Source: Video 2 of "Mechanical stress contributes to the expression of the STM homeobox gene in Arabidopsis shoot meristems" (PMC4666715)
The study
The authors ask whether mechanical stress acts as a signal for expression of SHOOT MERISTEMLESS (STM), a regulator of meristem identity. They alter stress in living meristems by compression, cell ablation or drug treatment, and follow fluorescent reporters.

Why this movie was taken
It is the compression test on one reporter line, pBOUND>>GFP (labelled pBOUND::GFPi), in the WS-4 background. GFP (green) is driven through an ethanol-inducible two-part system by 4.4 kb of sequence upstream of STM. Red dots are plastid autofluorescence. Plants were grown in vitro on the auxin transport inhibitor NPA to give naked meristems, then moved to NPA-free medium. The meristem is squeezed in a microvice. Confocal imaging, single panel, four frames: the first is labelled NoC (apparently before compression), the last t48h, timed from the start of treatment. The compression direction is not marked in the frames shown. Scale bar 20 µm.

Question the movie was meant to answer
Does the GFP reporter signal change in level or location when the meristem is compressed, and if so, when and where?

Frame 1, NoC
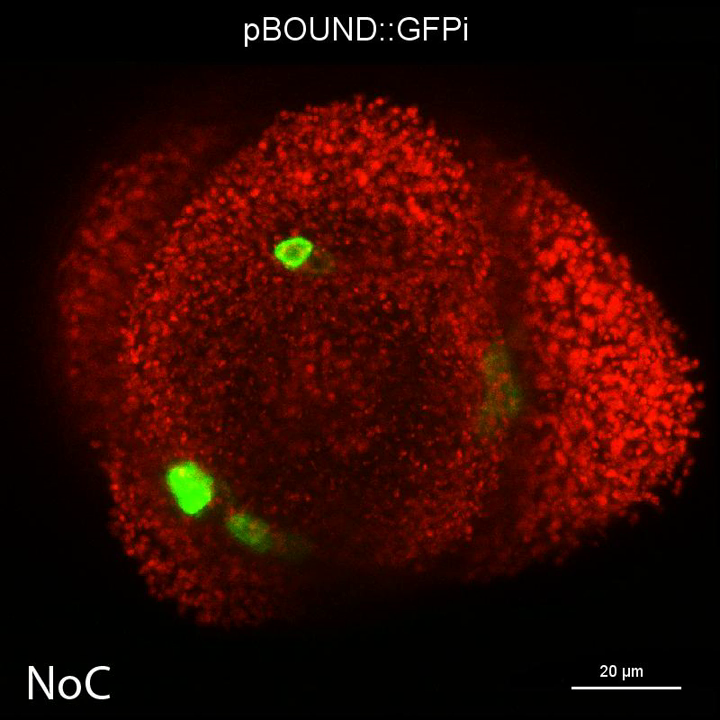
The shoot apical meristem is a dome of dividing cells that renews itself while shedding organs from its flanks. STM, a homeodomain transcription factor, keeps its cells undifferentiated. Where an organ emerges, slow-growing boundary cells fold into a crease that separates it from the dome, and in other work these folds carry strongly directional stress. Release from NPA restores auxin transport and lets organs form again, and here outgrowths already flank the dome. The largest is set off by a clear crease and has bigger, brighter plastids than the dome centre, which fits more differentiated tissue.

The experiment asks whether squeezing this tissue changes the activity of the 4.4 kb STM upstream sequence. GFP reports that activity only where ethanol has also triggered the two-part system, and it probably lags transcription. A dark cell need not lack STM: in other work an STM-VENUS reporter is high in the meristem centre, low in incipient primordia, and rises at the boundaries of older ones (PMC5992597).

Before compression, the reporter is on in only a few cells. A faint group lies in the crease beside the large outgrowth, and a bright patch with weaker neighbours sits at the dome's edge near another outgrowth. One cell on the dome's flank is bright at its periphery and has a single faint neighbour. The centre shows no clear GFP. Activity is thus sparse and mostly boundary-associated, perhaps patchy because induction is uneven, which leaves ample room to detect an increase.

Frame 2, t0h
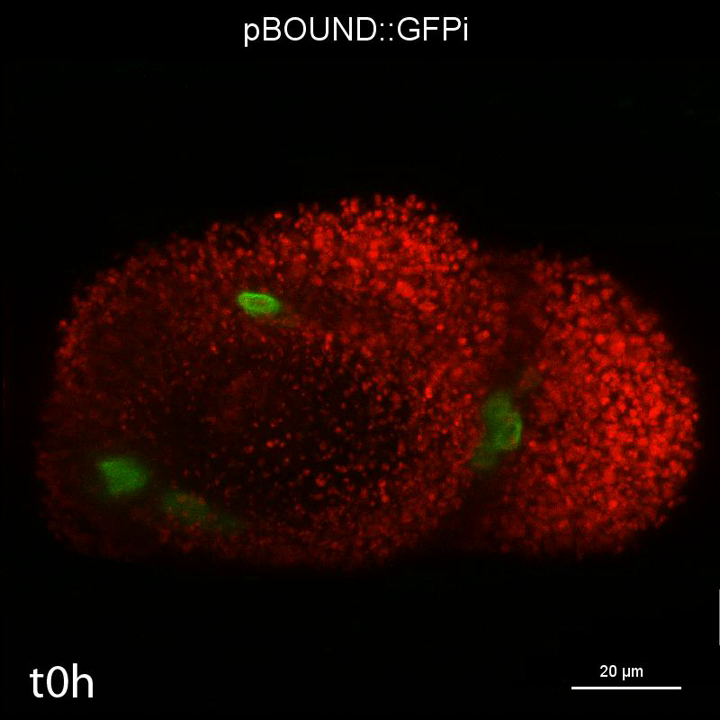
The meristem is now squeezed, and its tissue has deformed as a soft, turgid body. Its outline is about 30% narrower along one axis, from roughly 97 to 68 µm, and the small outgrowth that widened that outline beside the edge patch has been pressed out of view. The tissue itself is strained too: the GFP sites have moved about a quarter closer along that axis (43 to 32 µm) and about a fifth further apart along the other (57 to 69 µm). The vice probably presses along the short axis, roughly parallel to the crease beside the large outgrowth. That crease has opened, from about 7 to 11 µm, and a shallow furrow now shows at the base of the upper outgrowth. The flank GFP cell, at the end of this furrow, is flattened the same way, its length-to-width ratio rising from about 1.3 to 1.8, so strain reaches individual cells. Their walls probably carry altered, more directional stress.

The promoter shows no clear response yet. The same three sites carry GFP, with no new domain in the dome centre. The edge patch and the flank cell are dimmer, while the crease group is somewhat brighter and one of its cells is better outlined. At t0h, newly transcribed GFP should not have had time to accumulate, so squeezing and refocusing probably brought these cells into or out of the optical plane. This frame is therefore the better baseline for later changes.

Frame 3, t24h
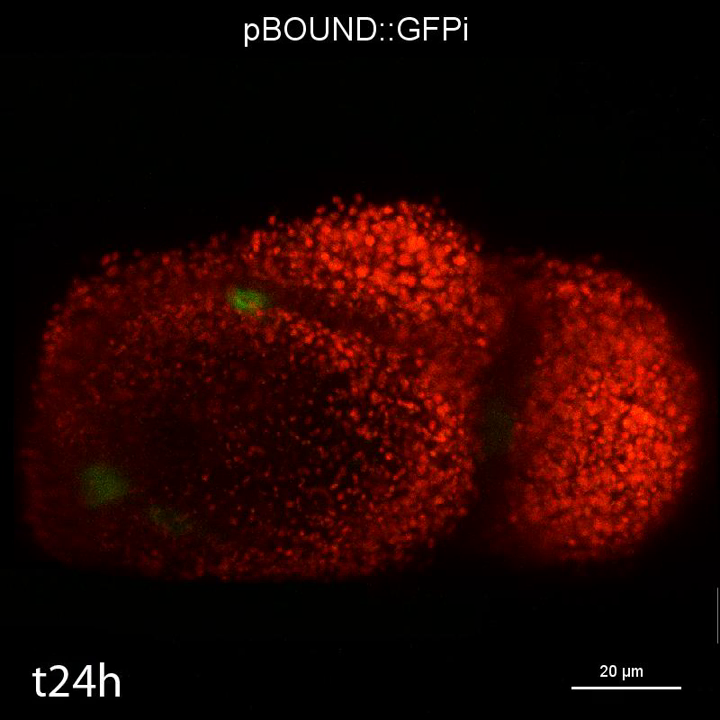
The meristem keeps building organs under compression, but the 4.4 kb STM sequence shows no sign of being switched on. The upper outgrowth now bulges further from the dome as the shallow furrow at its base sharpens into a distinct groove, and the crease beside the largest outgrowth has darkened, though it is hardly wider than at t0h, so boundaries are still folding. The upper outgrowth's plastids look brighter, perhaps because its cells are differentiating, but those of the largest outgrowth have only regained their pre-compression brightness, so depth or display could explain that change.

GFP has instead faded at all the original sites. The crease group is barely detectable, the edge patch and its neighbours are weaker, and the flank cell at the end of the groove has lost its crisp outline, with its peak signal down by about a third. No new cells light up in the dome or grooves. Ethanol induction has probably worn off, leaving GFP to turn over and dilute as cells grow. Deeper folding could also hide the crease cells, but less easily explains the edge patch. The GFP contrast is harsher in this frame, which could erase the faintest signal but not dim the brightest cell. Without an uncompressed control, this decline cannot be called mechanical repression.

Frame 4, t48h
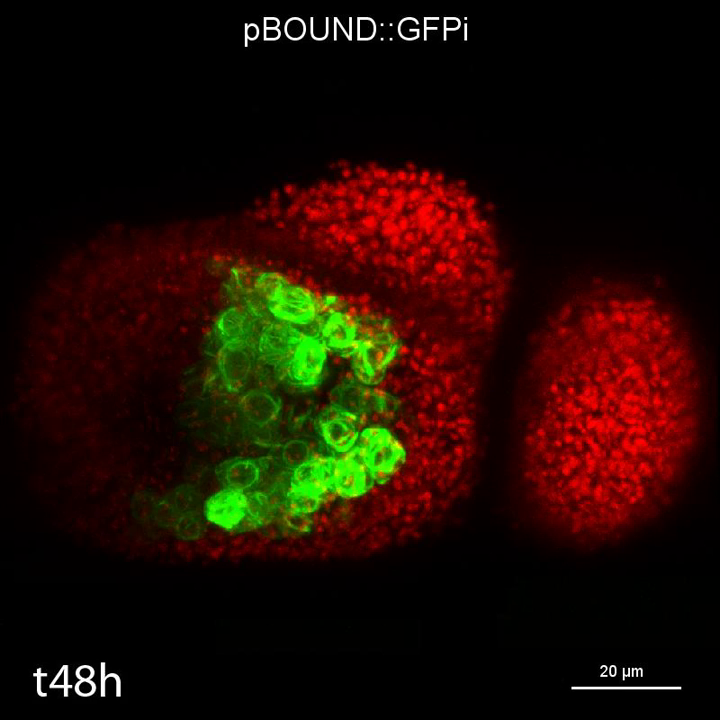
The dome's cells have now switched on the 4.4 kb STM sequence in force. Between 24 and 48 h, roughly 20 to 30 previously dark cells, covering about 1,500 µm², fill with GFP, far too many to be daughters of the few faint ones. Rings and strands inside them suggest ER-targeted GFP; the same line shows a similar pattern after ablation in the study's companion movie, so it is probably the reporter's normal look.

The response has a clear domain on the half of the dome facing the largest outgrowth. The brightest cells line the meristem side of the groove below the upper outgrowth and the opposite flank, with weaker cells between them, and the old flank and edge sites lie near its corners. The domain stops about 16 to 23 µm short of the crease beside the largest outgrowth. That crease, both outgrowths and the half of the dome away from the largest outgrowth show no comparable signal, although the whole tissue is squeezed, so local stress or cell competence probably limits activation. Plastids no longer bleed into the GFP channel, which suggests a less sensitive setting, so cells as faint as the earlier ones could go unseen; lower sensitivity would only understate the rise.

The delay suits gradual transcriptional activation and fits a mechanical effect, but renewed ethanol induction or organ development could contribute, and no uncompressed control is shown. If induction had worn off by 24 h, re-induction is needed to explain this rise.

Meanwhile, the creases deepen as organs separate.

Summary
The shoot meristem keeps a dome of undifferentiated cells while organs separate from its flanks through folded boundaries. STM maintains that undifferentiated state. Here GFP reports activity of its 4.4 kb upstream sequence, but only where ethanol induction also works.

Before compression (NoC), a few mostly boundary-associated cells carried GFP and the dome centre was dark. At t0h the vice had narrowed the tissue by about 30%, flattened at least one reporter cell and opened the main crease, with a shallow furrow now visible below the upper outgrowth, but no new reporter domain appeared. By t24h that furrow had sharpened into a groove and GFP had faded at the original sites.

Between 24 and 48 h, roughly 20 to 30 dome cells filled with GFP, on the half of the dome facing the largest outgrowth. The strongest lined the groove below the upper outgrowth and the opposite flank, with weaker cells between them. The organs and the other half of the dome showed no comparable signal. Stress could cause this slow activation by altering transcription, but the movie shows no intermediate steps.

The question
Partly answered. In the compressed meristem the reporter signal changes in both level and location, but late. The t0h and t24h frames show no activation, only the original sites, dimmer by 24 h. The t48h frame shows strong new signal across part of the dome, brightest beside the upper groove and on the opposite flank, so visible onset falls between 24 and 48 h. The tissue is still narrow then (about 74 µm against 98 µm before), consistent with sustained compression. The GFP setting appears less sensitive at 48 h, so the rise is not a gain effect and may be understated.

Companion movies from the study help with timing. The same line after ablation is dark at first, has one clear GFP cell at 20 h and many by 41 h, so this delay is not special to compression. A pSTM::CFP-N7 reporter is already brighter 22 h after compression, so part of the delay here may belong to the two-part reporter. The movie cannot show that compression is the cause: it has one meristem, no uncompressed control, no stated ethanol schedule, and organs developing throughout. Changes in focus could alter faint signals but hardly explain so many bright cells.

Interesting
First, the crease beside the largest outgrowth carried GFP at NoC and t0h, had almost lost it by 24 h, and shows none at t48h, while the younger groove's dome side is bright. Older boundaries may lack the strong response, or stress may differ there. Confidence is low to moderate: the deep crease could hide cells, and a signal as faint as the original might not register at 48 h. Full z-stacks of staged boundaries at fixed settings, with stress modelling, would test it.

Second, bright cells sit beside dim ones within the t48h domain. The mosaic is clear, but its cause is not: induction, promoter activity and cell stress could each vary. A second ethanol-driven reporter under a ubiquitous promoter would reveal uneven induction, and a direct STM reporter would bypass it.

Third, GFP forms rings and curved strands inside cells. It probably lies in the nuclear envelope and ER. Similar strands appear after ablation, including in a single weakly lit cell at 20 h, so neither compression nor high expression is needed to explain them. I am fairly confident of the pattern, less so of its identity. Co-imaging ER, nuclear and plasma membrane markers would resolve it.

